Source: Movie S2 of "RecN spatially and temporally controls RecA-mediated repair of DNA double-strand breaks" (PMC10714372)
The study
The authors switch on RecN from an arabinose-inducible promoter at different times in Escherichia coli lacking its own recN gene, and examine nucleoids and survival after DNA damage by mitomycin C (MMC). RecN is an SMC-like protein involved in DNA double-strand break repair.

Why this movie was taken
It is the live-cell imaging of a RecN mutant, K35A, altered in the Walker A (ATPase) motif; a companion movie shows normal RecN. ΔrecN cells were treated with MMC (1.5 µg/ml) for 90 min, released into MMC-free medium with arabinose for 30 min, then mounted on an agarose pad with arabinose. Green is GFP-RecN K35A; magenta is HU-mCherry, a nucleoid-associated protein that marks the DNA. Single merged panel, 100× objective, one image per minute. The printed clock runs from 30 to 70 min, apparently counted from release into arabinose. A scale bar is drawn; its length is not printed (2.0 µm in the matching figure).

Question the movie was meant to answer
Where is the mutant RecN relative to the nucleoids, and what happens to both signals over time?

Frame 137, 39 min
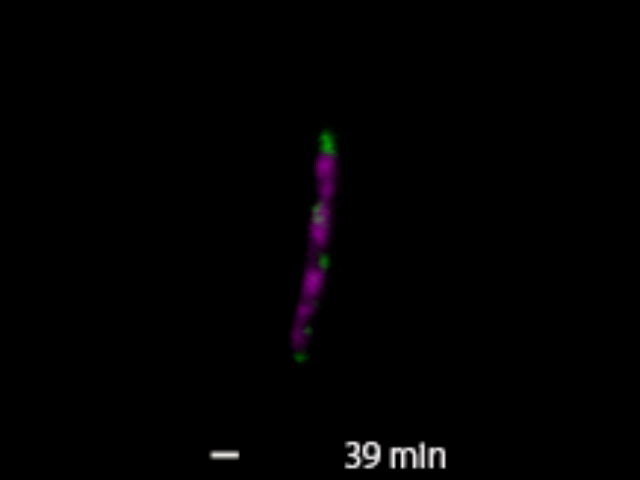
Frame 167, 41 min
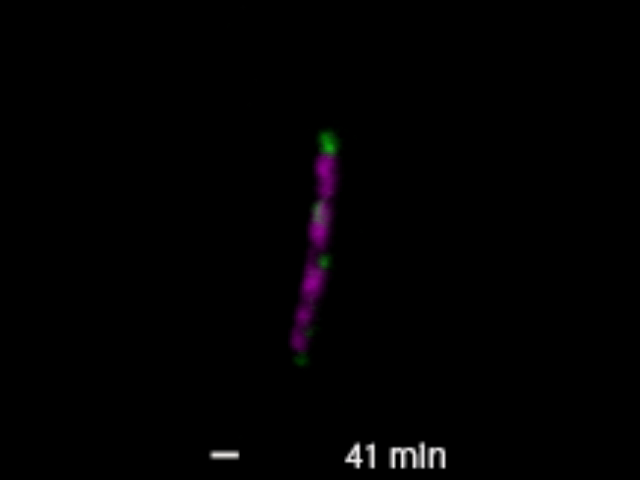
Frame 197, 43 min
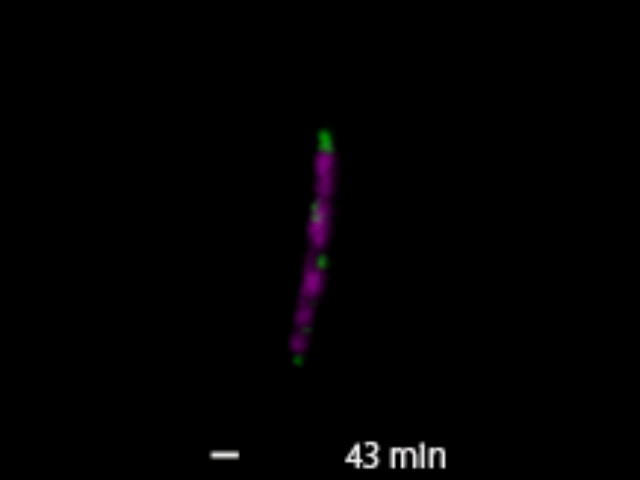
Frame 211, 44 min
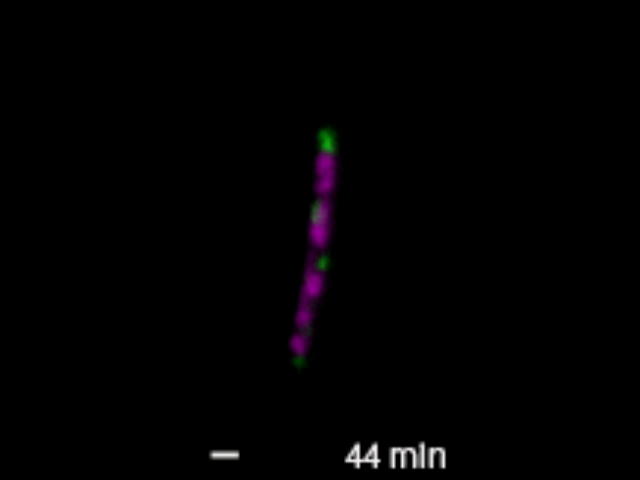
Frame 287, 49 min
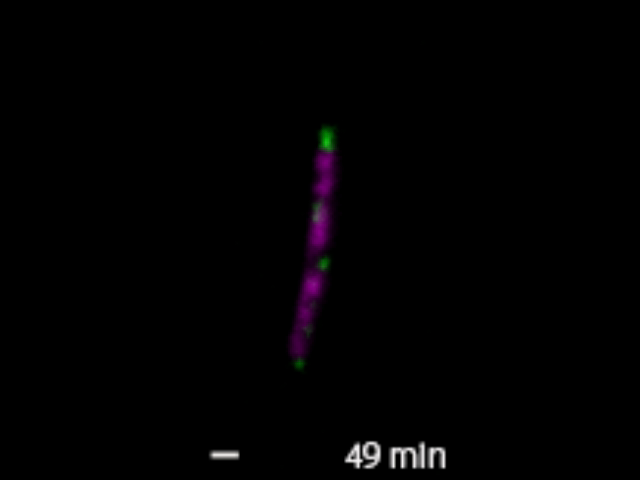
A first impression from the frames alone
Every internal RecN K35A site sits at a junction between DNA masses, and the overlapping patch is there before its junction forms. Seen: at 30 min the patch overlaps nearly continuous HU. Around 38-40 min a constriction appears at its edge facing the GFP-richer pole, and the patch then stays at the tip of the neighbouring mass, with its outer spot in the notch. The mid-cell cluster lies in the mid-cell gap and the faint cluster lies beside the last junction, so three internal sites match three junctions. The notes treat the patch as the exception to the DNA-poor pattern; it may instead mark a boundary. Inference: K35A may be held where the chromosome will divide into masses (an unrepaired or poorly cohesive region, or a future division site), or a bulky assembly may locally displace DNA. Nucleoid exclusion alone predicts that the gap comes before the protein, which does not fit the patch.

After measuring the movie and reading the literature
Mutant RecN sits at DNA mass edges
In one damaged bacterium, the three main internal clusters of a broken repair protein lie at or beside thin places between DNA masses, but a thin stretch was already visible at all three when filming began, so the movie cannot show that the protein came first.

The decisive test, whether protein or gap came first, cannot be run: both are already visible in the first image, and there is one K35A cell with one such site.

RecN helps cells rejoin broken DNA; the K35A form cannot support repair (Fig. S2). The first reader proposed that every internal K35A cluster sits at a junction between DNA masses, and that a patch overlapping DNA was there before its junction.

The placement is largely right. In the straightened cell, 3 of 3 main internal sites end in or beside an HU minimum. The mid-cell gap was already 70% deep at 30 min. The low gap is shallow, mean 23%, and missing in one of 41 images. The patch is different: its centre stays on about 0.74 of peak HU, and only its outer edge meets the notch. A further very faint GFP trace lies near a dip that later fills.

The order is not shown. In 4 of 4 images from 30-33 min a dip of 26-33% already lay in the weak stretch near the patch's outer side. This meets the first reader's own refuting condition in part: a weak place was present, though not the final notch. The notch then sharpened from about 37% to 58% depth, while the mid-cell gap did not change, which argues against focus or display.

Some measurements go against me. At 34-36 min the deepest point lay in a GFP-free place nearer the pole; from 37 min it lay beside the patch and stayed there. The early dip and final notch may therefore not be the same, and I withdraw the idea of steady movement toward the patch. Foci were also nearer to minima than random positions, though three foci allow no test.

Other counts go against a protein-made gap. A dip near s=57 had almost no GFP. In the one wild-type cell, 3 of 4 foci were beside gaps present from the start, which then filled, and the fourth stayed on dense DNA without a gap: 0 of 4 for focus first. Fig. 2 shows that most ΔrecN cells already have fragmented nucleoids before arabinose.

The simplest account is the source paper's: nucleoids part first, RecN collects in gaps including their edges, and K35A fails to restore them. Passive exclusion of clumped protein, known for aggregates, may add to this. Cause is untested here. What is left as new is one notch that sharpens beside one static patch; the paper prints this cell but does not discuss it. A role for the patch in placing that notch is possible, at about 10%.

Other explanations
1. Passive exclusion of inert assemblies from dense DNA: about 45% as a contributor (overlaps the best explanation). For: polar caps; bright mid-gap cluster; aggregates are known to behave so; the paper calls polar foci likely inactive aggregates. Against: the patch centre stays on about 0.74 of peak HU, and 1 of 4 wild-type foci stays on dense DNA.

2. K35A marks a boundary beforehand or locally displaces DNA (first reader): about 12%. For: the notch sharpens and settles 0.2-0.4 µm from the patch's outer edge at 37-40 min and stays with it. Against: weak HU was there in 4 of 4 first images; HU at the patch centre hardly falls (0.78 to 0.74); a GFP-free dip arises near s=57; 0 of 4 wild-type foci gain a gap.

3. Future division site: about 10%. For: gaps along a filament. Against: nothing shown; no division in 40 min. Untestable without a membrane or FtsZ marker.

4. Artefact: about 10% for the sharpening. Focus or display change is argued against by the unchanged mid gap; colour coding beside green by the deepening on the half away from the patch (0.15 to about 0.4-0.6). Raw channels are missing, so not excluded.

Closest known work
Nearest: PMC10714372 (opened, source). Same cell; K35A in gaps and at edges; gaps formed before induction; fragmentation rises. Left as new: only that one notch sharpens at 36-38 min beside one patch.
- PMC3636022 (opened, passages): aggregates kept at poles and mid-cell by diffusion and nucleoid exclusion. Same placement; differs: not RecN, no damage-made gaps.
- PMC12462666 (opened, passages): GFP-RecN foci at poles and between nucleoids, moving to the nucleoid after ciprofloxacin. Differs: functional RecN, DNA compaction.
- PMC5343486 (opened, passages): RecN limits sister separation; nucleoids merge after MMC. Differs: no K35A foci in the passages read.
- PMC13235916 (opened, passages): ΔrecN nucleoid fragmentation in MMC. Differs: fixed cells, no K35A in the passages read.
- Abstract openings only: PMC4123723, PMC6374313, PMC5966378, PMC6856136, PMC10165496; none of the openings reports protein-first gaps.

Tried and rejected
- Focus or display change as cause of sharpening: mid-gap control unchanged; not fully excluded without raw channels.
- Colour-coding artefact beside GFP: deepening also on the half away from the patch.
- My own first statement that the notch moved steadily toward the patch: withdrawn, because the minimum wanders until 37 min and then keeps pace with the patch edge.
- Random-position null: foci nearer to minima than random, but about 3 foci, so no valid test.
- Focus first in wild type: 0 of 4.
- Six literature searches: no report found of gaps forming at earlier RecN foci or aggregates.
- Not possible here: many-cell scoring, RecA, FtsZ or membrane marker, RecN-free control movie.

